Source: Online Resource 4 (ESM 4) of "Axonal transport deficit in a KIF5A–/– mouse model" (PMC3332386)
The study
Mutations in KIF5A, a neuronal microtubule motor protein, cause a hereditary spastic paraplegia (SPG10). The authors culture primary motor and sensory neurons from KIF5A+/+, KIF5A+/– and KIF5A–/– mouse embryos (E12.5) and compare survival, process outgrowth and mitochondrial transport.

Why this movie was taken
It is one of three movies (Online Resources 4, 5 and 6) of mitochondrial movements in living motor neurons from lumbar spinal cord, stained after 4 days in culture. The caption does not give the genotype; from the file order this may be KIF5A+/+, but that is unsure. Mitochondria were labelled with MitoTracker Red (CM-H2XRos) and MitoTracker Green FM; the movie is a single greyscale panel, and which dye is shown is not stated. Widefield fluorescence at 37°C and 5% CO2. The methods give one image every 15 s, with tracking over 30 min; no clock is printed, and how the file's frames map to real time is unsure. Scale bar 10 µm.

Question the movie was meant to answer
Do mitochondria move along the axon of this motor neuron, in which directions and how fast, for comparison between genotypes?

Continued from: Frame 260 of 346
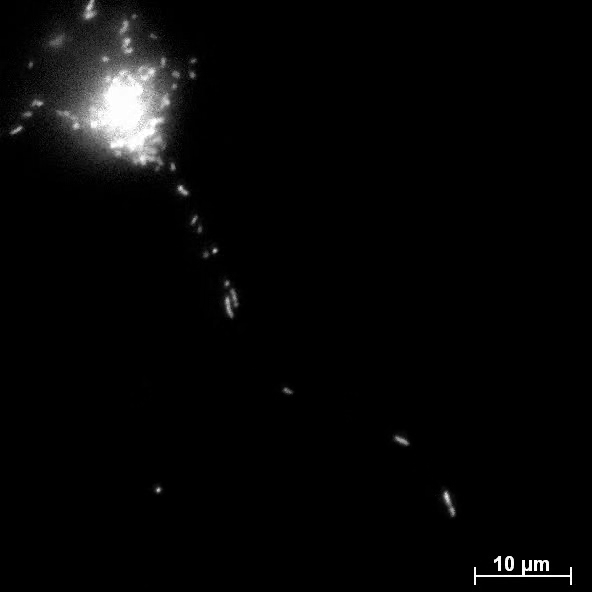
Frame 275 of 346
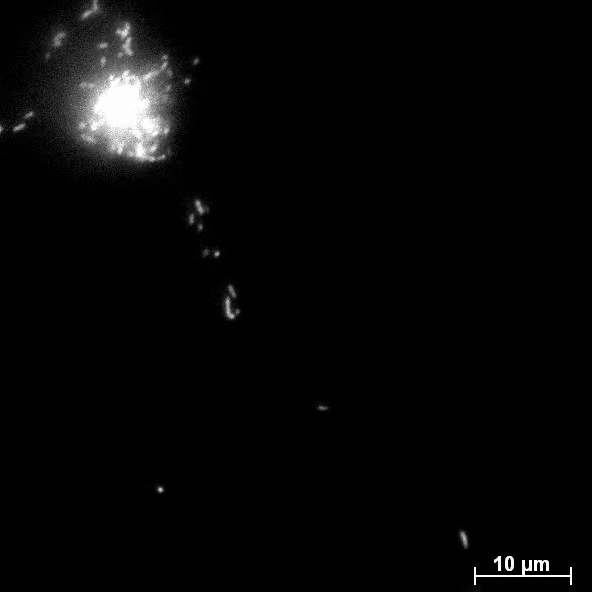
The neuron keeps its outward convoy running, but the three loads are now pacing separately. The tandem pair covers about 4 and then 5 µm, reaches the field edge and is gone by the end, probably still heading outward. The former follower keeps on behind it, making about 5.6, 3.1 and 3.5 µm, or 0.2 to 0.4 µm/s if each jump spans 15 s. The third load advances 2.2 µm, almost stops, then adds 1.5 µm. That stop-and-go suggests kinesin is disengaged or opposed on that organelle alone, so I overstated how uniformly the convoy moved.

At the soma's exit, the smallest mitochondrion vanishes as the rod ahead becomes longer and bent, consistent with joining it, although it could have returned. The rod then straightens and advances about 2.4 µm to the next pair, leaving roughly 5 µm empty, so export is not keeping pace. In the cluster, the parallel rods give way to a hooked one plus a short rod nearer the soma, by sliding or fusion. The other branch's dot stays parked.

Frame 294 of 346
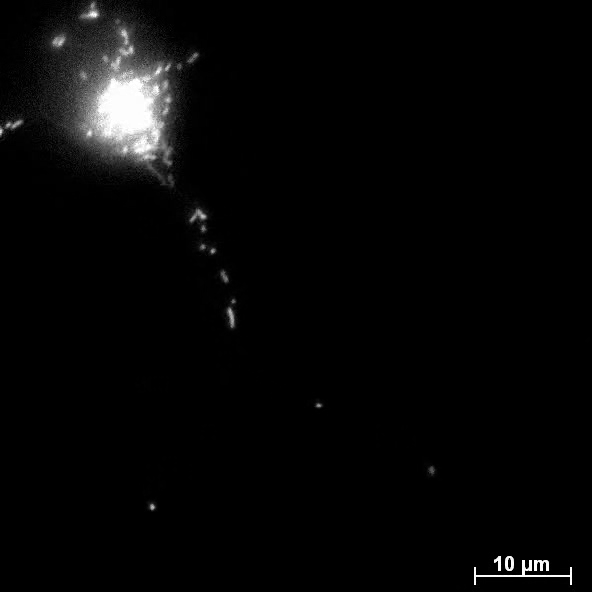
The neuron renews its outward convoy from both ends: the cluster releases another mitochondrion while the soma starts refilling the gap. The hooked rod straightens as a dot appears just beyond it, so a small mitochondrion probably came off its end by fission or broken contact. The dot runs outward about 4.7, 1.8 and 5.4 µm. The third load ahead gains about 2, 5.6, 2 and 4 µm, so its stall was only a pause, while the former follower leaves the field. These variable steps fit kinesin runs broken by pauses; both slow in the same interval, perhaps by chance.

Meanwhile a short rod in the cluster slips about 1.6 µm inward, so dispatch remains selective. The long-parked dot in the other branch finally moves, about 2 µm outward.

At the soma's exit, faint filaments extend about 3 µm toward the waiting rods, which have realigned into a V. This suggests export is resuming after the shortfall I noted, though thin or out-of-focus organelles coming into view could contribute.

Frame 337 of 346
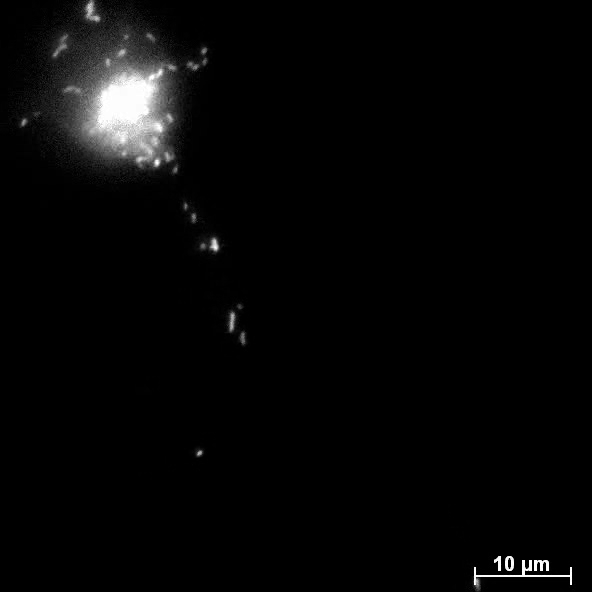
The neuron keeps outward cargo running in one branch while switching its long-parked dot in the other branch to inward travel. That dot creeps about 1.5 µm outward, then runs 6.4 µm toward the soma, pauses and adds about 1.6 µm, up to about 0.4 µm/s if each jump spans 15 s. Dynein has probably taken over from kinesin. In the first branch, the leader advances nearly 9 µm with repeated halts, while the dot behind covers about 19 µm in steps of 1.4 to 5 µm, cutting their separation from about 13 to 3 µm. The two keep stopping and starting at different times. By the end one remains at the field edge.

Beyond the cluster, a short rod travels about 6.5 µm outward past the nearly stationary longer rod, again showing that parked mitochondria do not block the track.

The soma's renewed export is brief: one faint rod reaches the V, but the next stays at the exit. The V breaks up, and part of it shifts about 3 µm outward into a brighter clump, by docking or overlap. Later, a dot on the outer side of the rod left in the gap is replaced by one about 3.5 µm nearer the soma, so it probably slipped back, though fresh export is possible.

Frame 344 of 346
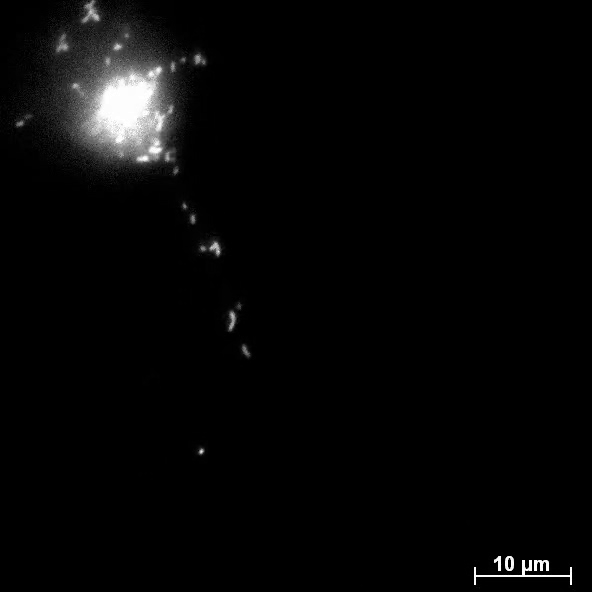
The neuron's mitochondria mostly make local movements here, though two are still on outward paths. In the branch that carried the convoy, the last mitochondrion at the field edge is gone, probably having continued outward. The dot in the other branch has almost stopped after its inward run, shifting only about 0.25 µm. Beyond the cluster, the short rod still advances about 1.3 µm outward, while the longer rod bends in place, as if pulled or pushed against a held point.

The small mitochondria in the gap and at the soma's exit hold still, so export has not resumed. Behind them, mitochondria at the soma's edge regroup into brighter clumps, and the cluster's clump opens into a bent, hooked form, by sliding, separation or rotation rather than transport.

These changes come in one jump and then hold, so this samples a single time step and cannot tell a lasting decline from a pause. Across the movie, this neuron clearly moves mitochondria both ways with frequent pauses and reversals, but without its genotype that cannot show what KIF5A contributes.

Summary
This motor neuron probably uses the start of its main process as a staging area. Mitochondria leave the soma one by one, collect in a loose cluster, and some then enter one of two branches. Opposing motors, probably kinesin-1 outward and dynein inward, move each organelle separately, with frequent pauses and reversals.

Early on (frames 1–25), inward traffic is conspicuous: a long rod travels from one branch to the soma. The proximal process empties by about frame 35. The soma visibly resupplies it from frames 50–73, long-range traffic lulls by 112, and the process nearly fills by 146. Inward runs appear in both branches around 169–184. From 203 to 337, the cluster sends successive mitochondria outward along one branch, and several leave the field. The last step (337–344) is mostly local movement, too short to call a lull. Mitochondria also bend, join and separate, but fusion and overlap cannot be told apart.

Times are file frames. The file holds 72 distinct images, nearly all shown for four or five frames (the first three are unevenly timed). At 15 s per image that is about 18 min; if it instead covers 30 min, images are about 25 s apart.

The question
The movie answers this partly. Mitochondria clearly move both ways along this neuron's processes. Inward runs show best in frames 1–25, 169–184 and 294–337; outward runs in 35–45, 212–275 and 275–337. Directed runs cover several to about 30 µm, while many other organelles stay parked or shift by 1 µm or less.

Speed is conditional. If each jump spans 15 s, most measured runs average roughly 0.2–0.4 µm/s. The fastest single jumps reach about 0.8 µm/s outward (frames 222–227) and nearly 0.9 µm/s inward (the long rod, frames 4–16). At 25 s per image all of these fall by 40%. Which process is the axon was not marked, and identities are sometimes ambiguous between jumps.

The two companion movies also hold 72 images. By a crude count, about a quarter of neurite mitochondria here have no mitochondrion within 1 µm of the same place in the next image; Online Resource 6 is similar, Online Resource 5 under a tenth. Crowding and detection affect this count, and with one neuron per movie and no stated genotypes it cannot show what KIF5A contributes. In cultured retinal ganglion cells, Kif5a knockdown lowers outward mitochondrial transport [PMC9983700]; the same test here needs known genotypes and many cells.

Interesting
1. The cluster apparently dispatched its late outward cargo into only one branch (frames 203–337), while the other held a single dot. Earlier (frames 21–45), a small mitochondrion probably entered that other branch, so it was not closed. Mitochondria may be sorted at the branch point by track modifications, local calcium or energy demand. I am moderately sure of the bias, but not of its cause. Longer imaging with tubulin-modification, axon and dendrite markers could test it.

2. Moving mitochondria pass parked ones on the same path (frames 54–64 in both directions, and 212–246), and a parked rod later departs with a small neighbour as a pair (246–275). Control probably acts on each organelle, and contact may restart or tow a stalled one. I am confident about passing, but unsure about towing. Faster two-colour imaging of mitochondria with TRAK, Miro or syntaphilin, plus their knockdown, would help.

3. Proximal mitochondria form rings, loops and hooks that later open (frames 184–227). Opposing forces on partly anchored organelles could bend them, but dye or light stress could too. I am unsure which. Lower light doses, motor inhibition, and matrix photoactivation with a membrane-potential probe could separate tugging, stress and fusion.

